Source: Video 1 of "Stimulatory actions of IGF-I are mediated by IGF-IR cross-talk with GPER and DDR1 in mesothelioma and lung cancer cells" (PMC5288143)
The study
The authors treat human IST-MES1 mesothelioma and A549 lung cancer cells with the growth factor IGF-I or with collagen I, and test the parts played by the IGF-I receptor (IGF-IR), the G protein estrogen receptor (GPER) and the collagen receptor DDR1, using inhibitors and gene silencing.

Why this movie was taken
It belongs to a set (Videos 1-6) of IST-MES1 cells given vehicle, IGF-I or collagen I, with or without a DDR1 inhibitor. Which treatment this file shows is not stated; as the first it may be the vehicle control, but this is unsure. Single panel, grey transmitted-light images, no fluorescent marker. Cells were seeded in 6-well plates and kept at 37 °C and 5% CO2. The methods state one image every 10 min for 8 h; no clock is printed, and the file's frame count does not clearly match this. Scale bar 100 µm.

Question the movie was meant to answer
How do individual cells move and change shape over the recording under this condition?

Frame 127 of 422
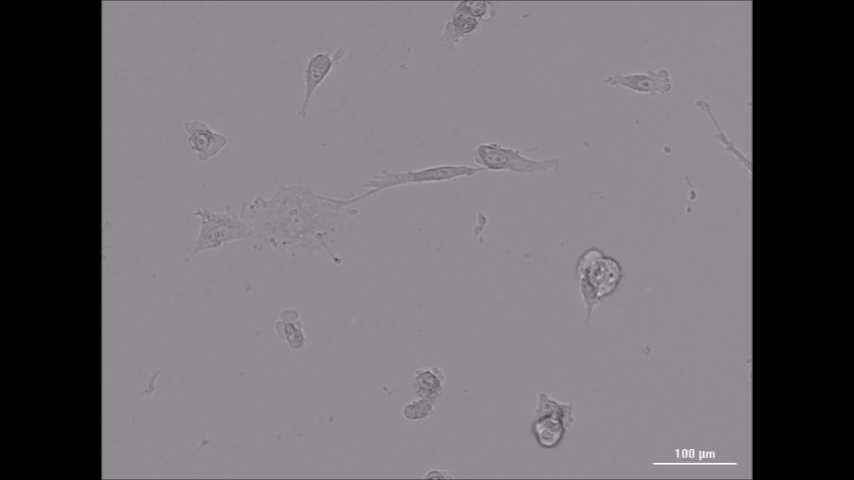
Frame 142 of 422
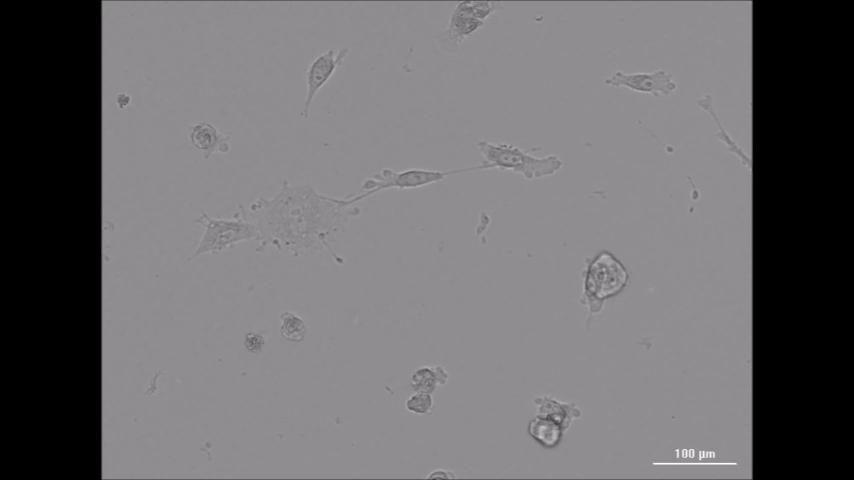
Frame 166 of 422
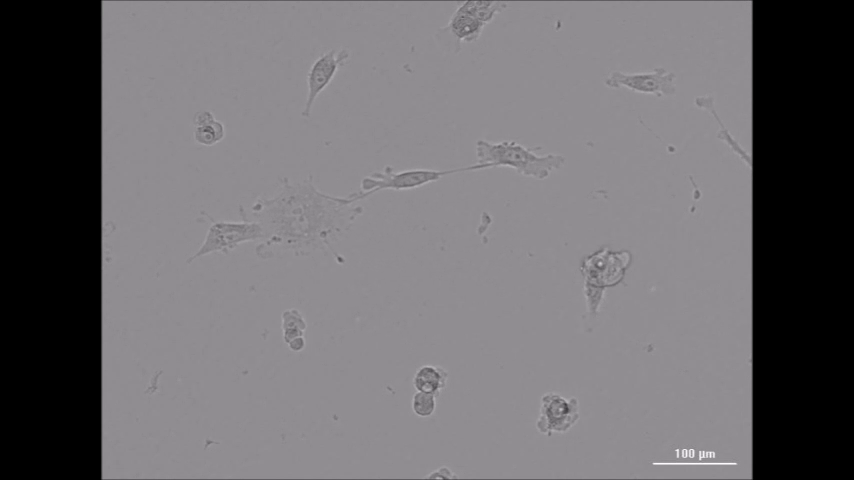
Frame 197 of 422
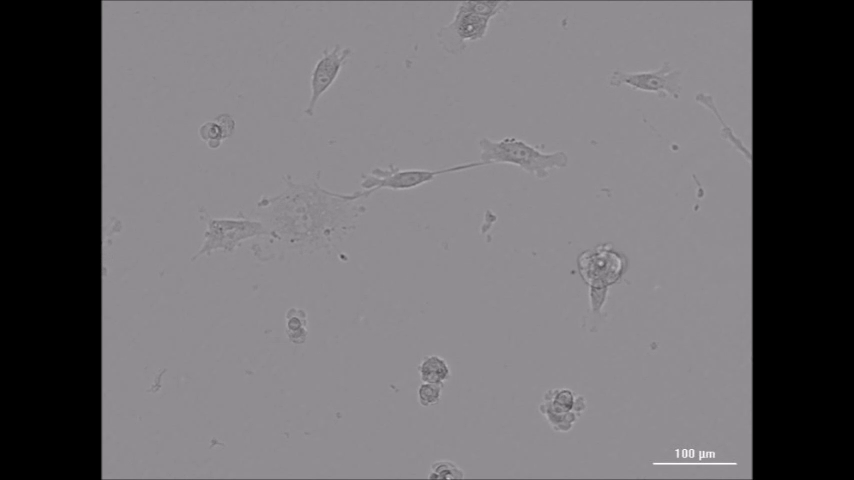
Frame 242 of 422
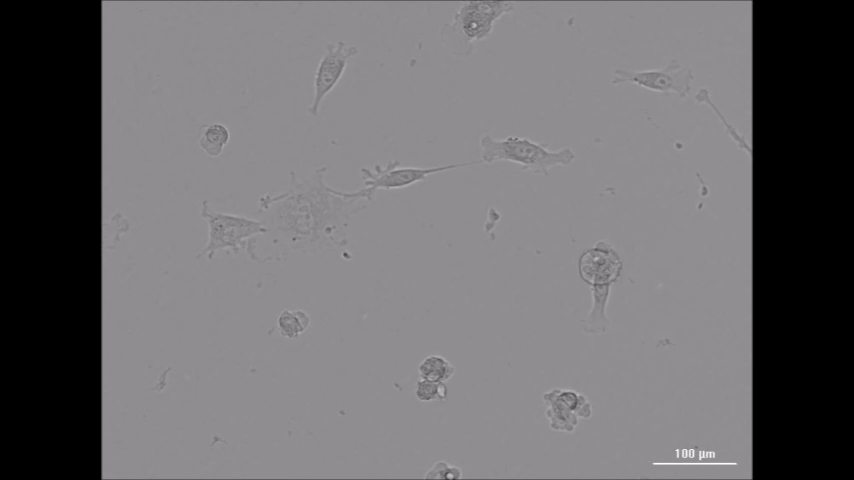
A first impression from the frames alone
A tether left by a retracting spindle first thickens, then drains, before it fails. In the frames, the partner tapers into a strand by 133-142. The strand becomes more distinct up to about 197, thins through 242-277 and is gone at 278. Meanwhile the partner's body moves toward the flat cell while still connected behind. A simple retraction fibre would be expected only to thin. Early thickening suggests cytoplasm or cytoskeleton enters the strand before it drains back (inference). Focus or merging of neighbouring fibres could also raise its contrast. The upper spindle barely moves when the strand goes, so by then it probably carried little load or the spindle was firmly anchored.

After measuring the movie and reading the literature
A dark lump slides back along a tether
In one tether between two cultured mesothelioma cells, a dark lump appeared at the neighbour's end, slid back along the strand to the retreating cell, and left a faint thread that later vanished between two successive images.

This rests on one tether in one movie. Whose material moves, what it is, and whether it is pulled cannot be tested here: there is no label, focus stack or laser cut.

In this vehicle-treated field (title card) two elongated IST-MES1 cells lie side by side. Between frames 125 and 135 the lower one, the partner, pulls left toward a flat cell and leaves a thin strand reaching the other cell's edge. The first reader saw this strand darken, fade and vanish at frame 278. That sequence is real, but its main feature was missed.

The strand does not darken all at once. A dark spot sits at the upper cell's edge from about frame 139, then moves as one elongated packet along the strand to the partner's body. Peak contrast is reached in order, from frame 168 at the far end to 216 near the body. The packet moves 2.0 um per image (r=-0.993, 23 images of the one packet), the body's tip about 0.7 um. At the stated 10 min interval that is about 0.2 um/min, but the file's length does not match the stated 8 h.

Several measurements limit this. Overall contrast steps up between frames 159 and 166; after dividing by debris, mid-strand sites still rise three- to fourfold, the ends much less, and the debris itself changes shape. Width is near the resolution limit, so thickening is not shown. Dark mass looks steady in a window that follows the body, but falls in a fixed window while the packet is still inside. Before frame 166 the tracker sits at its window limit, so the early stillness is judged by eye.

The reader's idea that material enters from the body and drains back is half supported: the return is seen, the entry is not. The best reading, at about 0.55, is that the partner's tail tip stayed stuck, let go, and its contents were hauled home. A packet from the neighbour, or a contraction wave, remains possible.

At frames 276-278 the strand is lost and the partner rounds and jumps about 19 um, while the upper cell moves about 0.4 px. This fits released tension or the partner's own contraction.

No similar packet was seen by eye in two strands of other movies, a weak test. The source passages and Figure 9 do not mention it. The nearest paper opened shows actin peaks drifting to the base of tubes pulled from axons; mesothelioma nanotube bulges are also known. It is a new case of a known kind.

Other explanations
1. Packet coming from the upper cell (cell-to-cell transfer), about 0.18. For: it emerges at that cell's edge, and mesothelioma nanotubes with cargo bulges are known. Against: the strand is left by a retracting tail whose stuck tip already explains the source. Not excluded.
2. Actin or membrane contraction wave with little net mass, about 0.18. For: fixed-window mass is not constant. Cannot be separated in transmitted light.
3. Focus or contrast scaling alone, about 0.04. A real step occurs between 159 and 166, but a global change cannot make a peak that moves about 35 px in order.
4. Overlapping fibres that zip together, about 0.05. A zipping front should leave the strand dark behind it; here each site fades again, and no second fibre is seen at this resolution.
5. The first reader's version: material enters from the partner's body, then drains back. The return is supported; early entry from the body is not, because the dark material is first seen at the far end. The reader's low-load alternative is not settled: the partner's 19 um jump fits released tension or its own contraction, and the upper cell may simply be well anchored, which the reader also offered.

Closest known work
Nearest opened: PMC13578904 (passages). In membrane tubes pulled from axons, actin retracts as localised peaks that drift toward the tube base, with almost no signal between the retraction front and the tip. Same: a packet moving to the base with a faint tube behind. Differs: pulled axonal tubes, labelled actin, repeated cycles.
PMC3302868 (opened, passages): mesothelioma nanotubes with bulges read as transported cargo. Differs: transfer between cells, not a packet returning along a retracting tail in the passages read.
PMC4215694 (opened) and PMC9806176 (opened): mesothelioma and urothelial nanotubes; nothing on travelling bulges in the passages returned.
PMC9950420, PMC7617726, PMC9786993 (abstracts only): migrasomes, local swellings on retraction fibres. PMC10881163 (abstract opening only): abrupt retraction of a narrow fibroblast rear.
Left as new: only the setting, one unlabelled packet moving along a natural tether of a mesothelioma cell, before that tether fails.

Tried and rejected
Uniform thickening: rejected, peak time is ordered by position. Entry from the partner's body: not supported, dark material is first seen at the far end. Focus alone: rejected, though it inflates raw contrast. Conserved mass as proof of transport: dropped, the fixed window does not support it. Width as a readout: unusable. Repeat in s002 and s007: none seen, weak test. The first crop missed the strand and was redone.

